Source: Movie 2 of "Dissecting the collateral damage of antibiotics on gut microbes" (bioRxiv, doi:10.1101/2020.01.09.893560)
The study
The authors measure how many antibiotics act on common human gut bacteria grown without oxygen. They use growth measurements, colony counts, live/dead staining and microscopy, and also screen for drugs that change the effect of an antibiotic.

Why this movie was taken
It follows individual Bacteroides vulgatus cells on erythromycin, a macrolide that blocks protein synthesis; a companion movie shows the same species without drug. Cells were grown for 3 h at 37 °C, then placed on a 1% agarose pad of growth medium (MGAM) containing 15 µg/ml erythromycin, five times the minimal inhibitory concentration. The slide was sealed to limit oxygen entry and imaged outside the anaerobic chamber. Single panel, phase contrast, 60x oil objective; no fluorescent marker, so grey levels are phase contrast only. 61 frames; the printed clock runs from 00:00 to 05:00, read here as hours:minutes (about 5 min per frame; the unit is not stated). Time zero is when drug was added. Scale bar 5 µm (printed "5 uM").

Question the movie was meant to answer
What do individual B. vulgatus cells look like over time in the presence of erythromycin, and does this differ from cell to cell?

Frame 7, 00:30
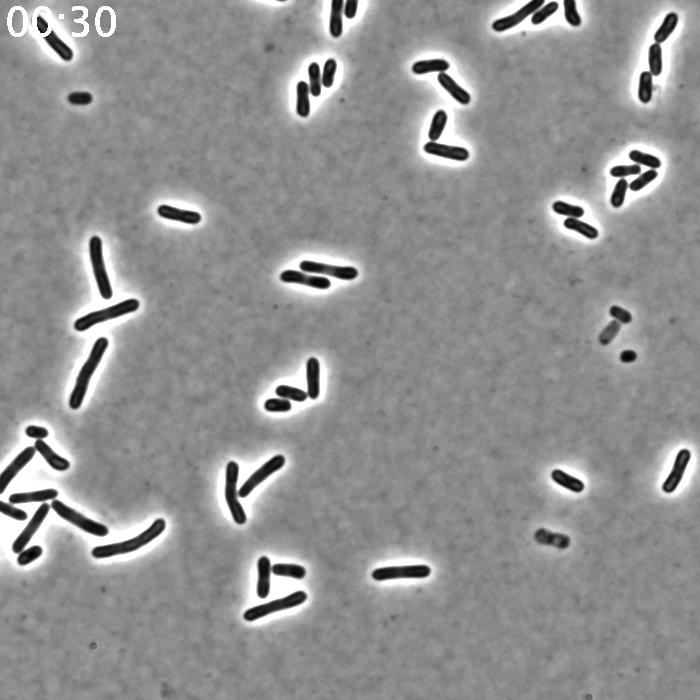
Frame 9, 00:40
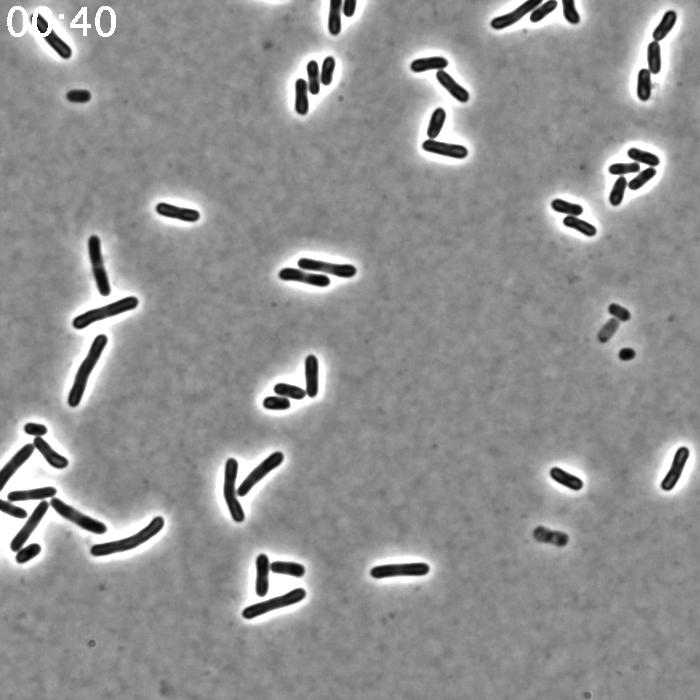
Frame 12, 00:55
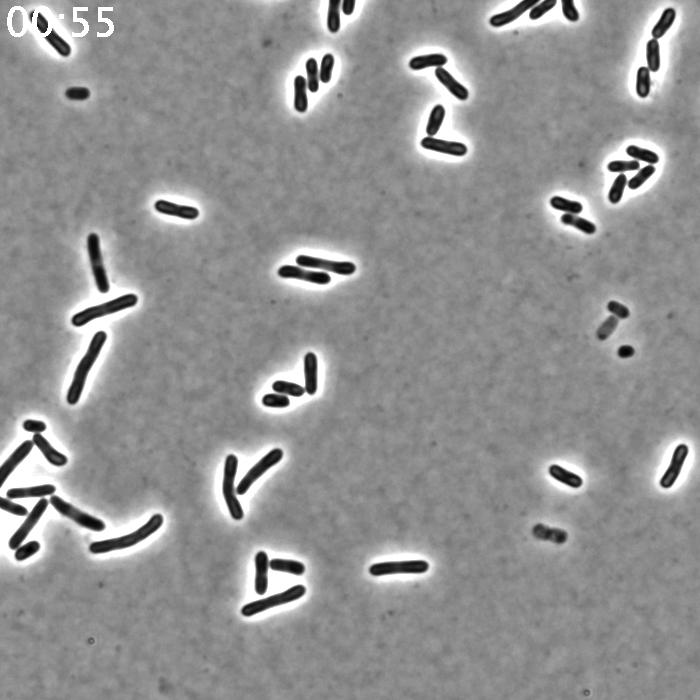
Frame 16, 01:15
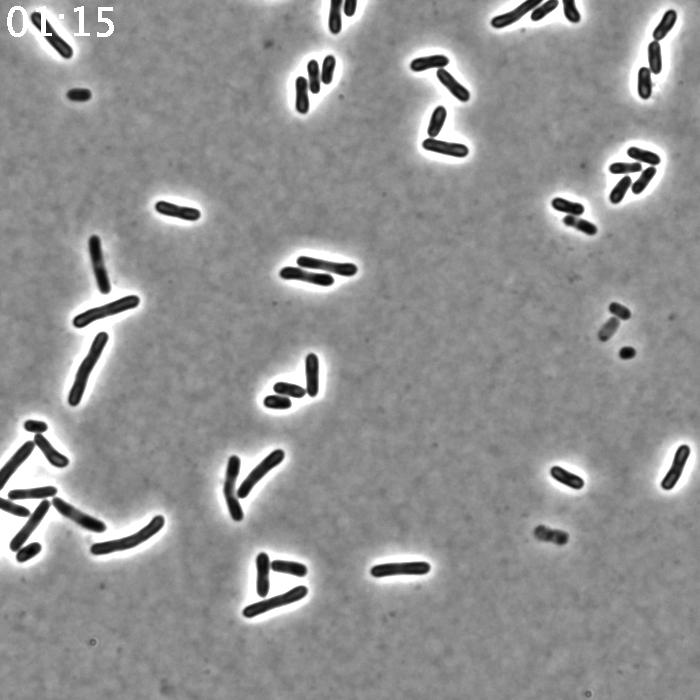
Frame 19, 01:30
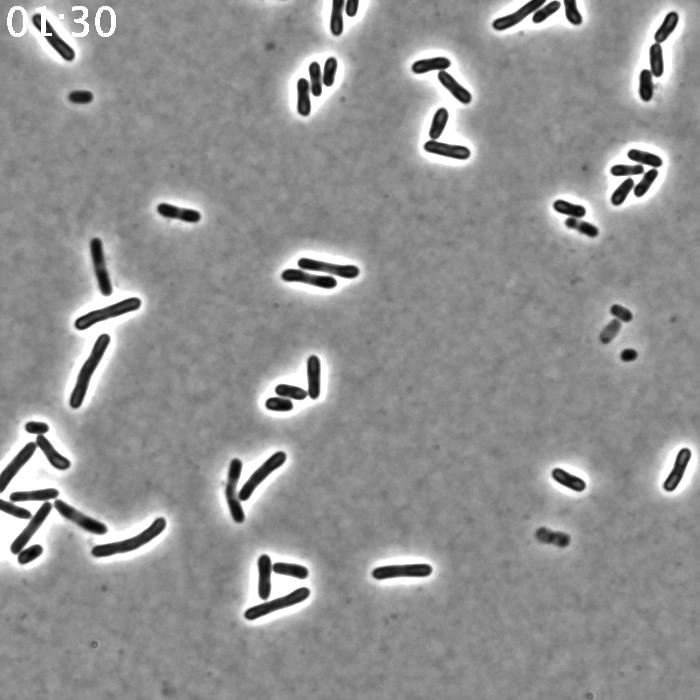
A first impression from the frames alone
A shared growth block ends in abrupt single-cell failure after delays of 30 min to over 4.5 h. Seen: each rod stays evenly dense, then within one or two 5-min frames loses its halo and becomes banded. The first is at 00:30 and the last clear one at 04:35, and touching cells can differ by more than two hours. Established: macrolides are classically regarded as growth-stopping. Inference: each cell crosses a threshold, for example when wall cutting outruns repair or the energy needed for turgor is lost, rather than declining gradually. What sets each cell's delay is unexplained. The study's viability assays may already cover the killing; the threshold-like timing is the less explained part.

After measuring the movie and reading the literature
Erythromycin-treated gut bacteria collapse suddenly, one by one
Under erythromycin, 29 of 31 measured Bacteroides vulgatus rods abruptly rearranged inside, usually within 5-10 minutes, each at its own time between half an hour and more than four and a half hours; whether the drug alone causes this was not tested here.

What cannot be settled comes first. No movie shows non-growing cells without drug for five hours, no dye marks membrane failure, and no filmed cell is tested for regrowth. A banding score meant to compare treated with drug-free cells failed its own check. Cause and mechanism are therefore inferred.

What is seen is solid. In one field of B. vulgatus on erythromycin, 29 of 31 measurable rods undergo an internal rearrangement, the first at 00:30, the last at 04:35, median 2.5 h. Removing objects with several jumps leaves 21 of 23. In about four of five, most of the change fits in two 5-min frames; dense cytoplasm is pulled into dark segments with pale gaps. Touching rods can differ by two hours, and no spread between neighbours was detected, though the sample is small. In B. uniformis, 17 of 23 objects do the same. Drug-free cells simply divide, as judged by eye.

The first reading needs narrowing. The halo fades over an hour or more rather than vanishing. Rod interiors lighten before failure in 24 of 27, but ghosts and already-failed rods lighten too, and in B. uniformis there is no difference at all, so this cannot be called a precursor.

Risk rises with time in B. vulgatus (shape 2.1, p=0.001, corrected for the unscored first 25 min); in B. uniformis the result depends on which objects are kept (p=0.07 or 0.002). This fits accumulation of damage or of drug, or fixed differences between cells. Grey level at failure varies two-fold and does not predict delay, so a threshold is not shown.

The nearest known result is cytoplasmic condensation in E. coli on kanamycin or ciprofloxacin, with per-cell onset times and a link to membrane damage and turgor loss (PMC8055701). Here a similar look appears with a macrolide in two Bacteroides species. The source paper already reports blebbing, shrinkage and lysis and appears to show two of these rods in Fig. 2e; no per-cell timing was found. Oxygen or light remains the main rival.

One lead is left. Colony counts of B. vulgatus fall about a thousand-fold in 1 h of liquid treatment, when 2 of 31 rods on the pad have collapsed. B. uniformis points the same way more weakly. Collapse may be a late sign of death, but conditions differ; washout and dye tracking of the same cells, beside a non-growing drug-free control under strict anaerobiosis, would decide.

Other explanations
(a) Oxygen or light in a sealed slide outside the chamber, acting on cells that cannot make new protein: about 0.3 as main cause. For: no late non-growing control; the paper's oxygen test is doxycycline in E. coli only. Against: drug-free cells grow for over 2.5 h on similar slides; liquid cultures lose CFU and become PI positive.
(b) Wall cutting outrunning repair as the trigger: about 0.2. For: blebs and bursting cells in Fig. 2e. Against: the rods checked here mostly keep their outline.
(c) Energy or turgor collapse as the trigger: about 0.3. No reporter; not separable from (b).
(d) Prophage or toxin lysis: about 0.05; retained outlines do not suggest it; untested.
(e) Focus or display artefact making the steps: below 0.02, since neighbours step in different frames. For the slow lightening, however, imaging drift is a serious rival.
(f) Constant risk: disfavoured in Movie 2 (p=0.001); in Movie 4 depends on the object set (p=0.07 or 0.002).
Triggers b-d are nested in the main explanation, not added to it.

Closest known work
Nearest: PMC8055701 (opened by passages). E. coli on kanamycin or ciprofloxacin: phase-light gaps with darkened dense regions, turgor loss, distributions of per-cell condensation times, a membrane-damage model, the same phenotype under anaerobic conditions, no recovery of condensed cells after washout, and the statement that cells can die well after treatment starts. Left as new: the same appearance with a macrolide in two Bacteroides species, with per-cell times and a rising risk in 29 B. vulgatus events from one field.
PMC11153495 (opened by passages): tetracycline and E. coli ED1a envelope distortion; no single-cell timing in the passages read.
PMC12694919 (opened by passages): macrolide antagonism in Bacteroidaceae; no single-cell lysis in the passages read.
PMC10989873 (search opening only): chloramphenicol becoming bactericidal in B. subtilis mutants.
The 2021 journal version of the source was not reachable, so it may contain more.

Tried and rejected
- Halo as step marker: clipped and slow.
- Gradual lightening as a precursor: weakened; ghosts and already-failed rods lighten too, and Movie 4 shows no difference.
- Single-frame banding score for drug-free controls: failed its own positive control and flags drug-free cells.
- Step detector on drug-free movies: not applicable, cells grow and move.
- Optical threshold: no support.
- Spatial wave, neighbour contagion, length dependence: none detected, low power.
- General swelling before failure: area +4%, length +5%, width unchanged in 13 rods, though one rod gained 17% in area.
- First Weibull p-values (7e-6 and 0.008) ignored the blind first 25 min and were replaced by corrected ones.

